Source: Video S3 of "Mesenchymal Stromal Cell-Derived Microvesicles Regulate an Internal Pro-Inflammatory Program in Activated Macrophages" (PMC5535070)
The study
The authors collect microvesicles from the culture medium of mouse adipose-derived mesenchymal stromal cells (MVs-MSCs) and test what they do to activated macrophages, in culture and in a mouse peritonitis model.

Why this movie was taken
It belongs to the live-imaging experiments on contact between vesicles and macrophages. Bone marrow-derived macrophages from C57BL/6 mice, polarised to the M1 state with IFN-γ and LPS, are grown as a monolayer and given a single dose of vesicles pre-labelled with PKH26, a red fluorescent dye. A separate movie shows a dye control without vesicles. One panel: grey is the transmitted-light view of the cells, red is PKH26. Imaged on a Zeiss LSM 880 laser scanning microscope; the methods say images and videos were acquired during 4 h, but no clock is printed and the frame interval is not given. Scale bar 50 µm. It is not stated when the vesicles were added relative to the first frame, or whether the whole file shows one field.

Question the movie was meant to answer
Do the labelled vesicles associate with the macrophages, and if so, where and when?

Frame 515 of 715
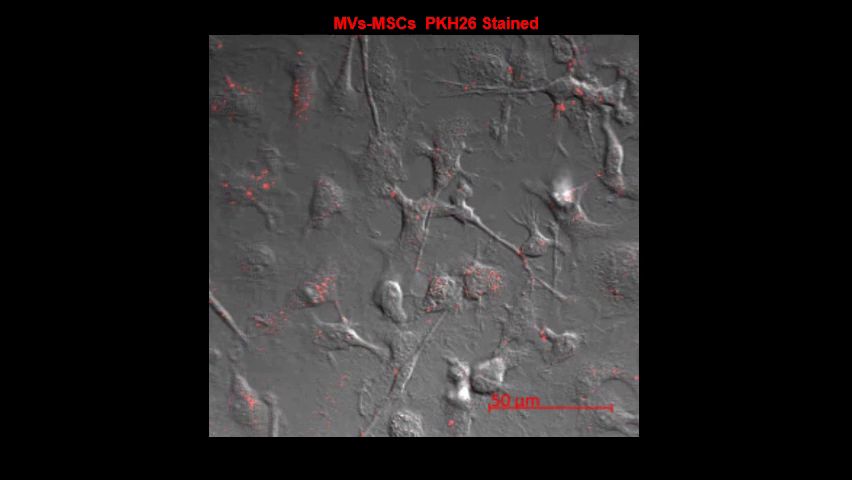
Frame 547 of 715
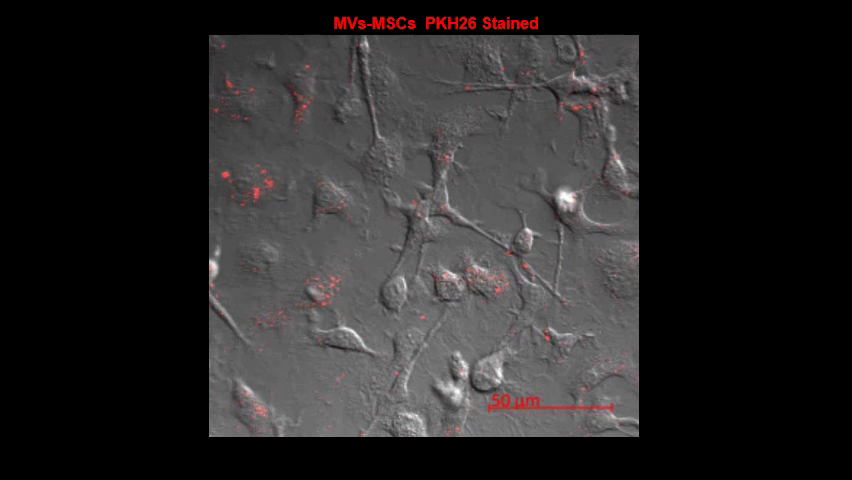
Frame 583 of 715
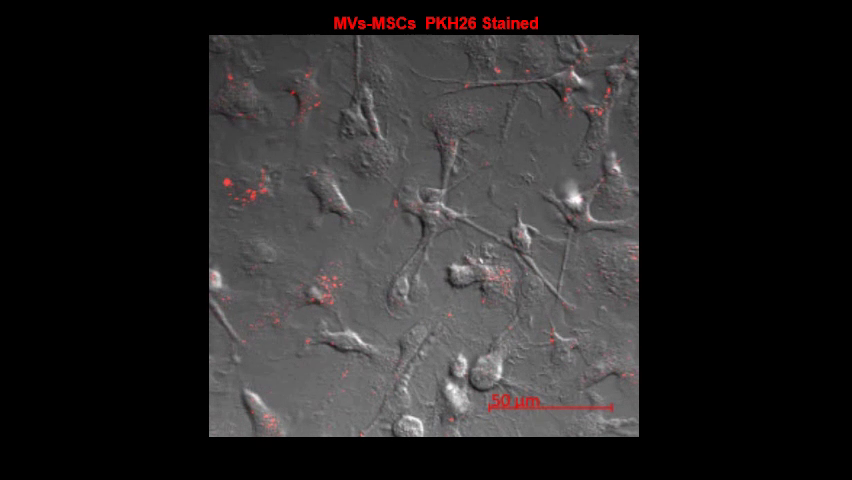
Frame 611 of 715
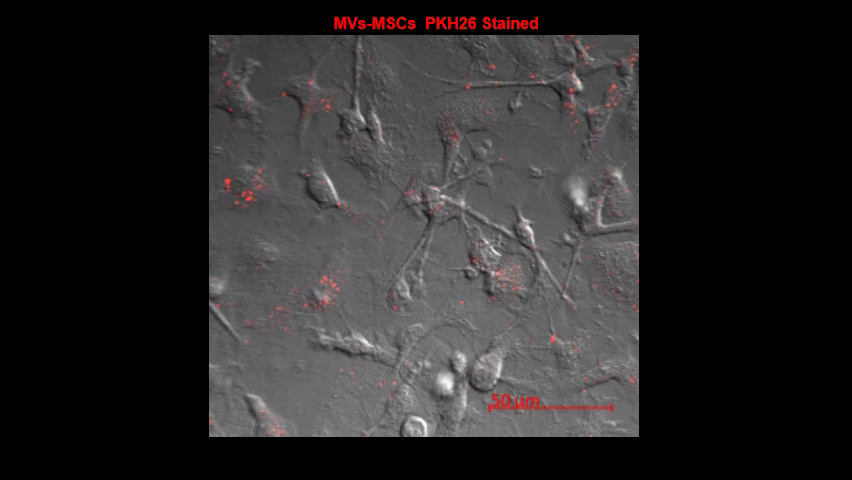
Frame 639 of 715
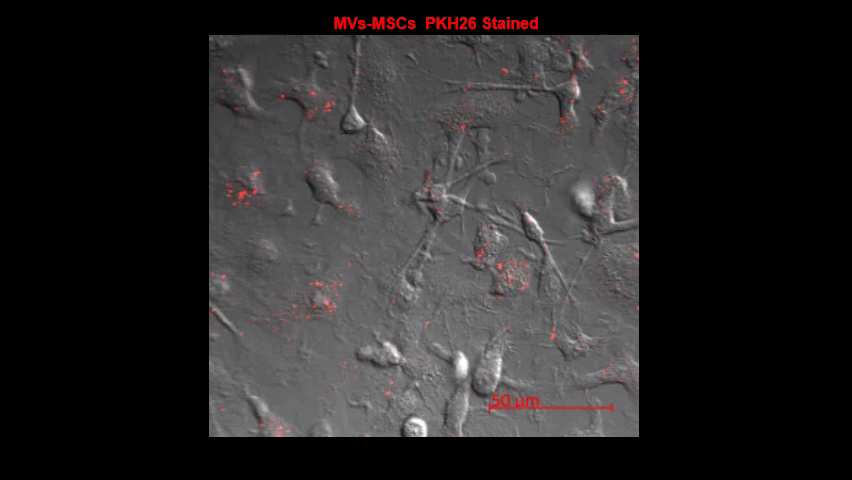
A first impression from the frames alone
The drifting punctum goes out and comes back, so it probably rode an almost invisible lamella throughout. Frames and notes: a punctum left near the vacuolated cell's lower edge (about frames 515-547) moves steadily outward by about 11 and then 7 µm over seemingly open substrate. It is then swept back about 17 µm with a folding margin (613-623), ending within a few µm of where it began. Just before the return, the arched margin is visible beside it. Inference: outward and return distances match, so the particle was probably on an advancing and then retracting sheet too thin to see. Capture would then have happened near frame 530, not 613. It would also mean that label scored as lying on bare substrate can already be cell-bound, so the cell-associated share is underestimated.

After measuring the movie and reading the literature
Vesicle spot drifts out, then returns to macrophage
One red vesicle spot (one of one tracked in detail) moves out over apparently bare dish, probably near the front of a very thin macrophage sheet, and is then drawn quickly back to the cell body while visible parts of that sheet stay in place.

What could not be tested comes first: this file has no membrane label, no z-sections and no clock. Whether a sheet lay under the spot throughout, whether the spot was on or in the cell, and what moved it are untested. The claim rests on one event in one cell.

The path itself is real. The spot moves 7 µm onto the visible front of the lower-left macrophage at frames 523-529. It then goes outward 19 µm between 541 and 613, with one reversal, in a directed way, and returns 16 µm in about ten frames, nearly straight, to 3-4 µm from its 529-535 position. Drift is much smaller. The spot is missing in one examined frame (617), but its neighbours lie on one line.

Was a sheet there? Late in the outward leg, probably. Flicker is higher around the spot than 4 µm ahead in 10 of 10 windows at 573-609, texture likewise in 10 of 10 frames at 571-615, and a granular fan joined to the cell is visible around or behind it from 593. Against this, the same measures show no clear difference earlier (5 of 8 windows, 3 of 6 frames), there is no gradient over all 18 windows, and the late windows overlap and were chosen afterwards. Riding a sheet at 541-571 is therefore inference.

The return does not look like the whole sheet folding. The right side of the fan stays within 1 px per step, and the arch and nearby texture move upward while the spot goes left and down. But matching failed directly on the spot's path, so a local fold is not excluded. Transport along or within a persisting sheet is the better reading, about 60%.

One further case was checked in this movie. At about 341-413 a spot moves out along a visible process, then inward. At 417-425 the ruffled tip is still extended while the spot moves in; from 429 the tip also retracts, so this case mixes both modes. Video 1 gives no verified case; the dye control has no red on cells.

The source paper reports attachment and incorporation, with stills in Figure 2A, and nothing on such paths in what I read. The nearest opened paper shows vesicles moving both ways on neurites; inward transport of particles on protrusions is well known. What is left as new is the macrophage sheet setting. It suggests, without measuring how often, that transmitted light can miss cell-held label. PKH26 spots may also not be vesicles (abstract).

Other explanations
1. Sheet advances, then folds or retracts with the spot fixed to it (the reader's version): about 20%. For: it ends 3-4 µm from where it was; matching failed directly under the spot, so a narrow or second layer could have folded unseen. Against: the visible fan and arch persist and move upward, not down-left.
2. Loose on the substrate for some or all of the outward leg, captured later, up to 613: about 13%. For: nothing resolved beneath it at 541-571, and no flicker or texture difference there. Against: contact at 529, directed motion, and the differences from 571-573 on.
3. Pulled outward by the upper cells on an unseen filopodium or fibre, then recaptured: about 5%. No fibre seen, but it would be hard to see.
4. Two spots joined in error, or stage drift: about 2%. One examined frame (617) lacks the spot, but neighbouring positions are in line and drift is small.
Speed cannot decide the motor. If 715 frames span 4 h (assumed, 20 s per frame), outward is about 0.8 µm/min and return about 5 µm/min: faster than the 2.2 µm/min mean for virus on protrusions, close to one bead example at 87.5 nm/s, inside 0.011-0.412 µm/s for vesicles on neurites.

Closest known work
Nearest, opened: PMC8275823, single large astrocyte vesicles on neuron processes move outward, inward or both (29 of 84 bidirectional). Same: out-and-back travel of a vesicle on a cell. Left as new: a macrophage, a broad near-invisible sheet, slow outward and fast inward legs, one event.
PMC2518865 (opened): virus particles carried to the cell body on filopodia and retraction fibres by actin flow. Differs: HeLa cells, no outward leg on a sheet.
PMC5299216 (opened): beads at the lamellipodium edge carried inward by actin flow, even while the edge advances. Differs: fibroblasts and beads.
PMC6750930 (opened): macrophage filopodia and lamellipodia extend, retract and leave membrane fragments on the dish. Differs: shed fragments, not vesicle uptake.
PMC8323758 (opened): review of vesicle uptake; passages returned held nothing on sheet riding.
PMC11903687 (abstract only): single-vesicle tracking and endocytosis.
PMC12087298 (abstract only): PKH26 forms dye particles indistinguishable from vesicles, so the spot may not be a vesicle.

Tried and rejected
Texture map in a check: display range saturated; not used.
Texture values and flicker separate spot from ahead only late (from 571-573); they fail to do so earlier, and neither is proof of a sheet.
Block matching on the spot's own path failed (0.35-0.53).
First out-and-back search used an 8 px link radius and missed this event, so its 20 hits are discarded. The second found it as the top hit (20.9 µm), but its wide radius can swap spots, so 33 of 422 (main) and 74 of 286 (Video 1) are not rates; only 2 main-movie hits were checked by eye (this event and).
Backward tracking before 515 was abandoned because two faint spots cross there.

